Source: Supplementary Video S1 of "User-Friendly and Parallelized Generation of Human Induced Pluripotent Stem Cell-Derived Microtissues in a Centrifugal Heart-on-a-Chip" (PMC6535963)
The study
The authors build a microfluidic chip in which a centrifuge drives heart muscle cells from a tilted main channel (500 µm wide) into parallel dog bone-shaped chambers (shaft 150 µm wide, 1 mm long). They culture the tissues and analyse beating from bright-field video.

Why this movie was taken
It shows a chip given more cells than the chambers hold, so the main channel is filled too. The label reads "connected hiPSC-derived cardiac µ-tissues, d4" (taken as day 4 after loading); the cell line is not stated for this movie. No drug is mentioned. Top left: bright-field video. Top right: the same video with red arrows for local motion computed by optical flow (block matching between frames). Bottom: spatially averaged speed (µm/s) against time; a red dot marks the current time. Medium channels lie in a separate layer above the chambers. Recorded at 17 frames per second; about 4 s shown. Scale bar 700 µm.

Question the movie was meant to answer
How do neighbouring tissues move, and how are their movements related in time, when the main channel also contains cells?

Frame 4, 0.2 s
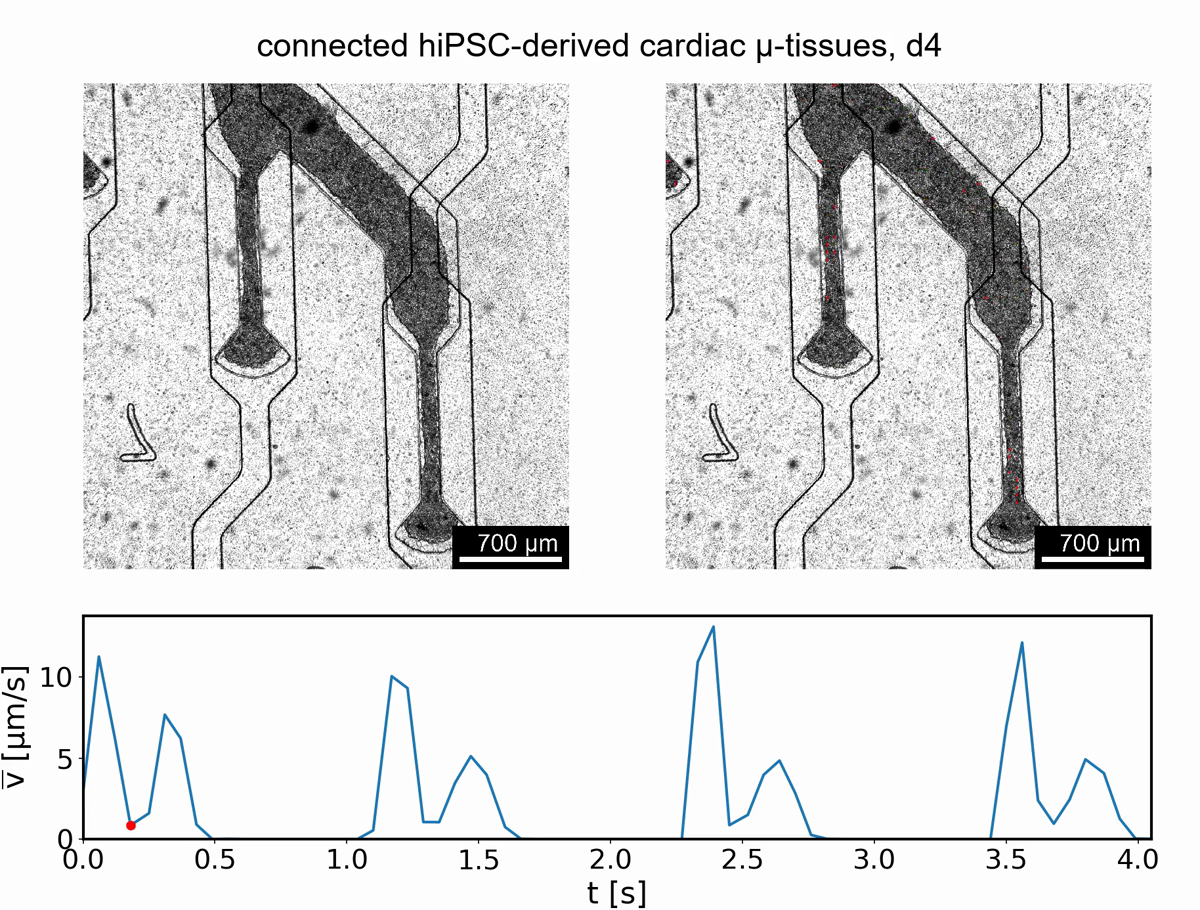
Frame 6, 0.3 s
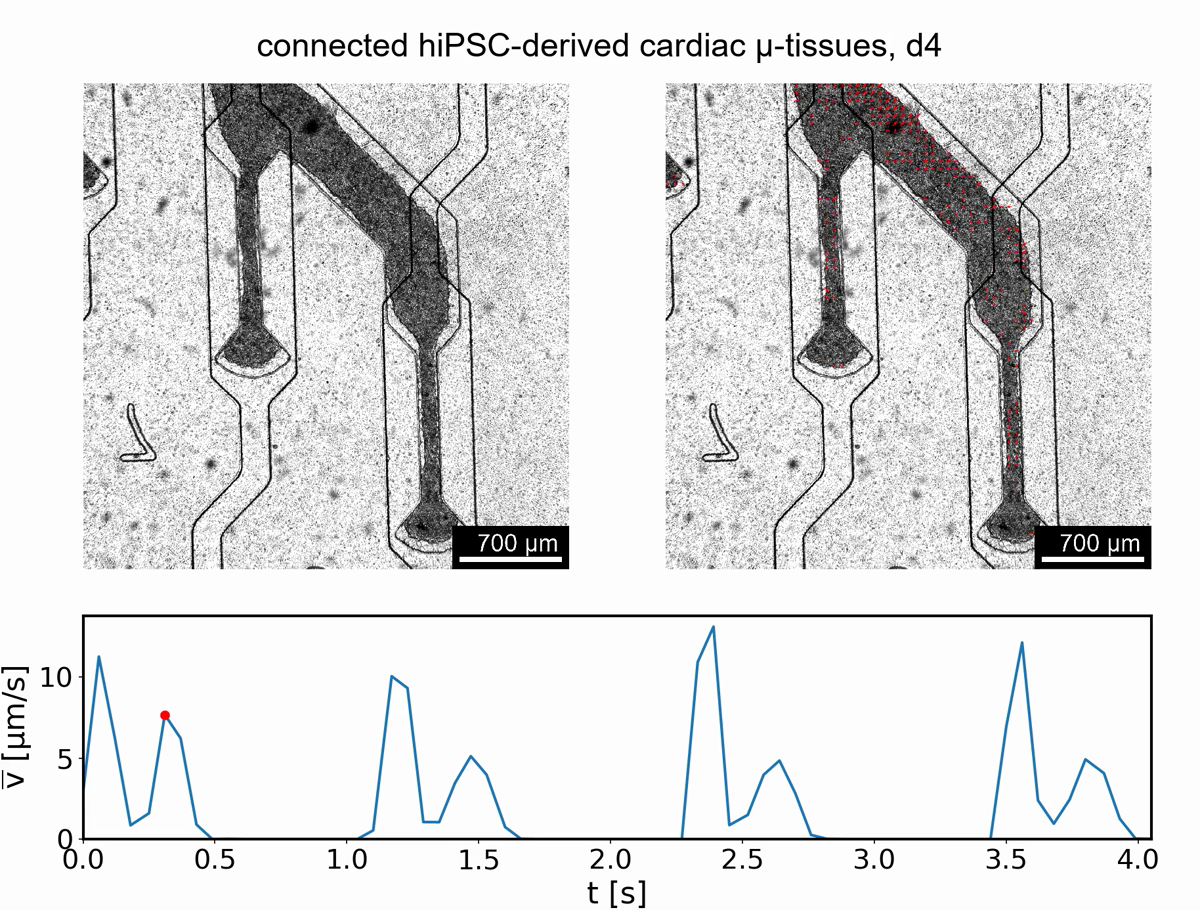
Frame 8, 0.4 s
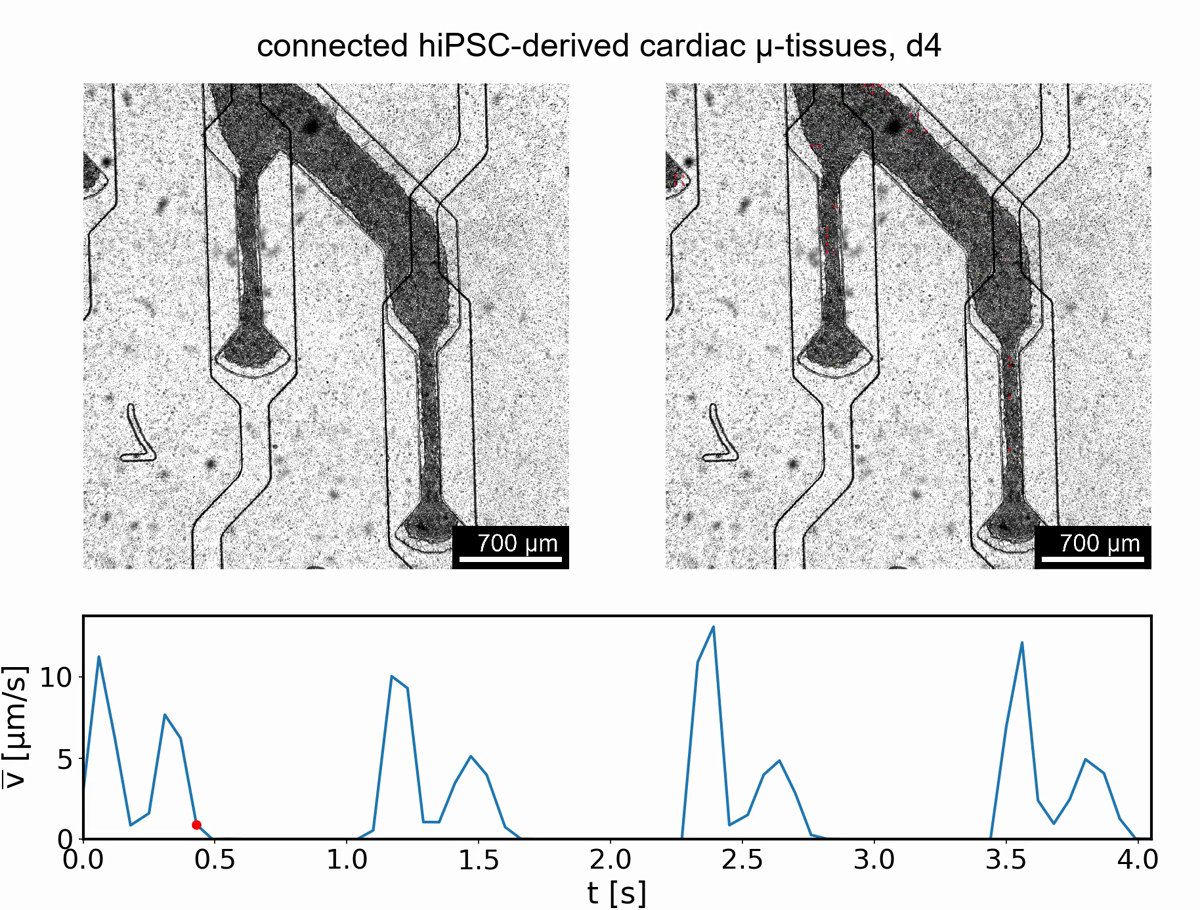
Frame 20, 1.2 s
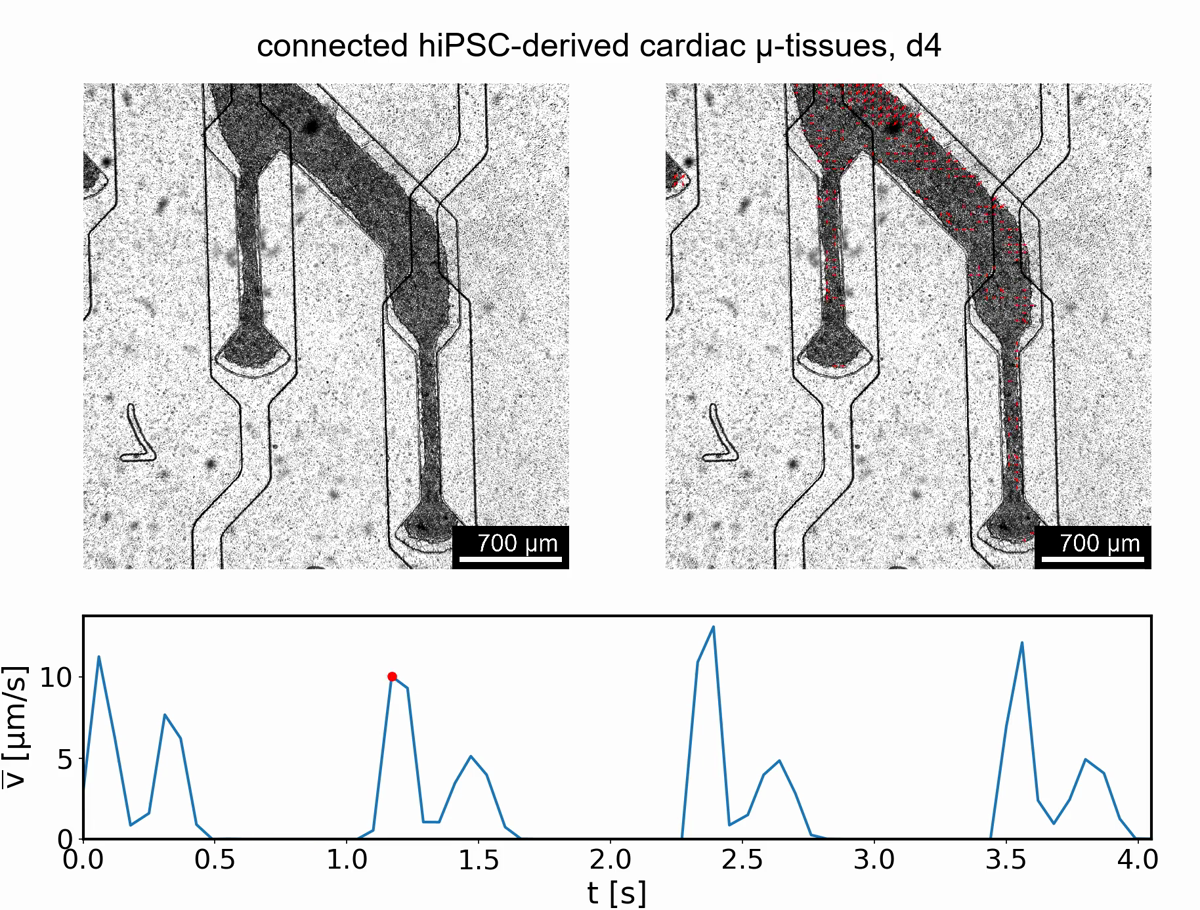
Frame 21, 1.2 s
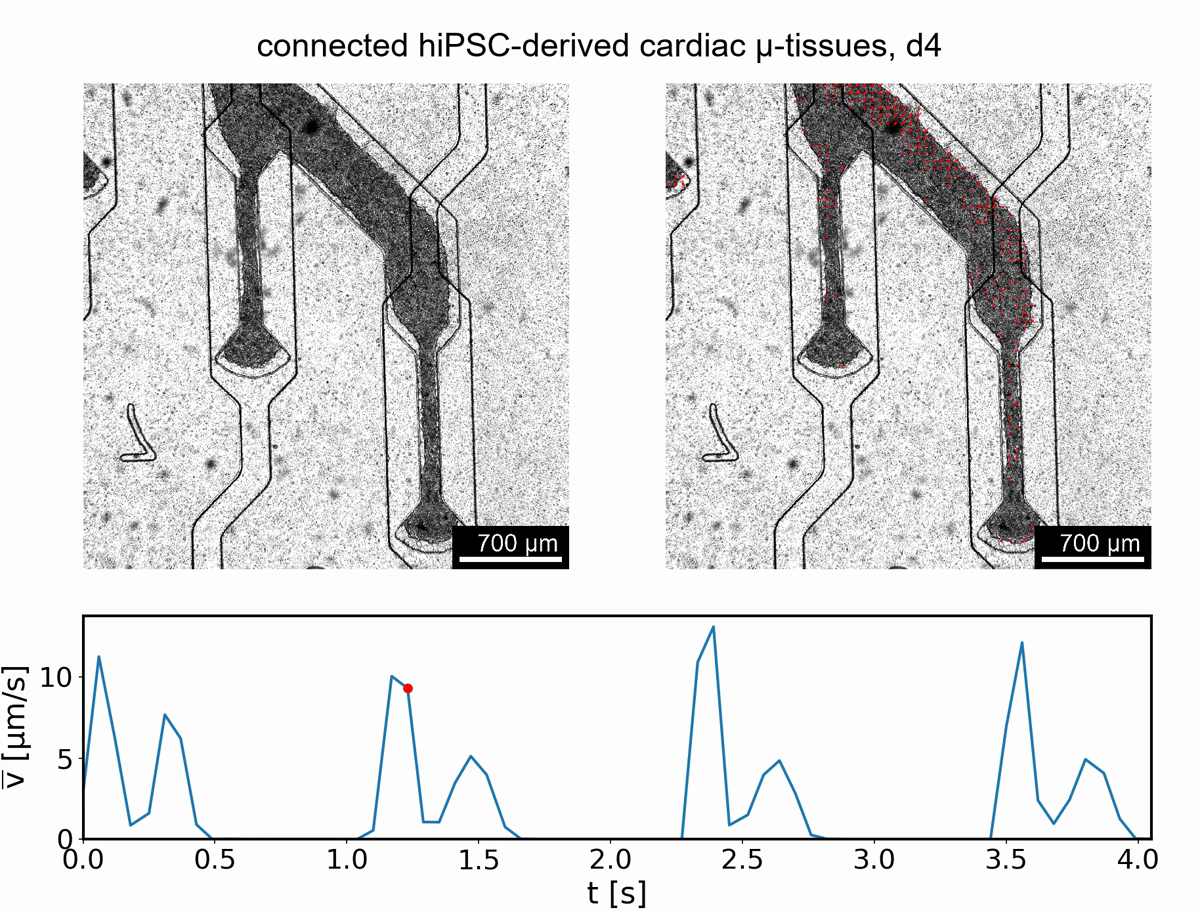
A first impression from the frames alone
The first midshaft reverses early, overshoots its resting position and swings back in every beat. Seen: this segment moves at each turning point and again late in relaxation. In beats two to four it travels back toward the main channel past its resting position, about 0.4 µm in the second beat, while the bridge is still contracted. Inference: passive recoil of the segment would end at rest, so neighbours still contracting, probably at the bridge or chamber entrance, pull it on. The fibre may relax sooner than the bridge and be stretched by it. Joining tissues through an overfilled channel would then add late stretch that isolated fibres would not have. In heart muscle generally, stretch late in contraction can speed cross-bridge detachment and alter calcium release, so this could affect function. The displacement is subpixel and needs confirmation.

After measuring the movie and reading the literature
Heart-fibre midsection swings past rest each beat
In all four filmed beats the middle of one lab-grown heart-muscle strand moves one way, turns early, passes its resting place and swings back, and some strands filmed singly do something similar, so a joint between strands is probably not needed to explain it.

The cause cannot be tested here: there is no cut bridge, no force, calcium or voltage, and no recording of the same fibre unjoined. What can be tested is the motion, and it is real in 4 of 4 beats of one fibre. Its size is not established.

Subpixel tracking of the first fibre's mid-shaft gives movement away from the main channel, early reversal, and a late excursion past rest of -0.28 to -0.57 apparent µm, with background and wall static within about 0.01 µm. Alone this is weak: shifts are under a tenth of a pixel, offsets in tissue reach about 0.2 µm, stronger smoothing loses the overshoot, a rigid shift explains 7% or less of the image change, and only 6 of 26 windows pass a strict test. The stronger evidence is the authors' own arrows. A late mid-shaft burst occurs at frames 8, 26, 45 and 65; its arrows lie on the onset side of the reversal arrows in 11 of 11 blocks. A segment that then rests must have been beyond rest before. The film ends during the fourth return.

The bridge explanation is only partly supported. The bridge is still 40-57% displaced at the overshoot in 3 of 4 beats, but 28% in beat 1, and the segment below the mid-shaft appears lengthened in all four, while shortening above is clear only in beats 2 and 3. Fibres filmed singly also cross rest: Videos 3 and 5, parts of Video 7 (probably the Video 5 tissue a day later), and 2 of 6 testable tissues in Video 8. Video 2 does not. These controls are imperfect. Videos 3, 5 and 7 show only the shaft and have a different time course, some of their windows do not reverse, and Video 8, the one with demonstrably unsynchronised tissues, has the poorest scale and few passing windows. Fibre 2, on the same bridge, shows no sustained overshoot in three windows, but was not given the strict test. So a bridge is probably not needed, and a contribution is not excluded.

The best account, inferred, is uneven contraction along a fibre held at both ends. The passages read in the source do not discuss it, and its absolute-speed plots hide reversals. The nearest paper I opened reports central extension in a beating microbundle; sarcomeres overextending late in contraction are also known. What remains new is a description of one segment in one joined fibre. The claimed effect on function rests on imposed-stretch work and is untested here.

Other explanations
1. The still-contracted bridge or entrance pulls a fibre that has already relaxed (first reader).
FOR: bridge 40-57% displaced during overshoot in 3 of 4 beats; pull in the right direction; segment below the mid-shaft lengthened.
AGAINST: bridge only 28% displaced at the deepest point of beat 1; reversal past rest in fibres filmed singly; the upper shaft also goes beyond rest in beats 1, 3 and 4; fibre 2, on the same bridge, shows no sustained overshoot (3 windows; its late arrows do not show the sign pattern). Fibre 2 was not given the strict test, and one window shows a brief +0.2 µm. As the necessary cause about 8%; as a contributor about 25%.
2. Compression or tracking artefact.
FOR: 0.06 px, low R2, offsets near 0.2 µm, loss at sigma 2.5; a texture bias would repeat every beat.
AGAINST: the authors' arrows show the late burst and sign reversal, 11 of 11 blocks. About 7% for direction; the stated size is unreliable.
3. Whole-field drift: excluded by static background. Under 1%.
4. Out-of-plane or sideways motion seen as axial.
FOR: sideways motion of similar size in several windows; 19 of 60 onset arrows horizontal.
AGAINST: 45 of 45 late mid-shaft arrows vertical. Focus change not testable. About 8%.
5. Elastic or inertial ringing: unlikely in low-inertia viscous tissue (established mechanics). Under 2%.

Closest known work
Nearest: PMC10965069 (MicroBundleCompute; passages opened). hiPSC microbundles show heterogeneous strain, and one example extends at the tissue centre during beats, discussed as necking. Same: tissue-scale stretch of part of a beating strand with no bridge. Differs: pillars, and no reversal-then-overshoot sequence in the passages read.
PMC13574337 (eLife; passages opened): sarcomeres in hiPSC heart cells overextend beyond rest, mostly at the end of contraction, while neighbours keep contracting or relax. Same: internal tug-of-war. Differs: sarcomere scale, partly random between beats, whereas this repeats in 4 of 4 beats.
PMC9510985 (passages opened): an imposed 1% stretch late in the twitch speeds relaxation in rat papillary muscle; bears only on the claimed consequence.
PMC10911597: search abstract only.
PMC6535963: source, opened.
Left as new: only the description of this sequence in one segment of one fibre on a joined chip.

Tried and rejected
Correlation search on a 0.05 px grid: too coarse and locked to rest. Heavier smoothing (sigma 2.5-3): unstable, overshoot not resolved. Reading arrow direction by eye: not possible, replaced by centroids. Fixed-column tracking of Videos 5 and 7: the lower windows missed the tilted fibre and a second run disagreed with the first; redone with tissue-following windows. First Video 5 background window was nearly textureless and unusable. Absolute calibration: not achievable. Not done: strict test on fibre 2, chance rate for Video 8, arrow-sense decoding in other movies, net integration of arrows.

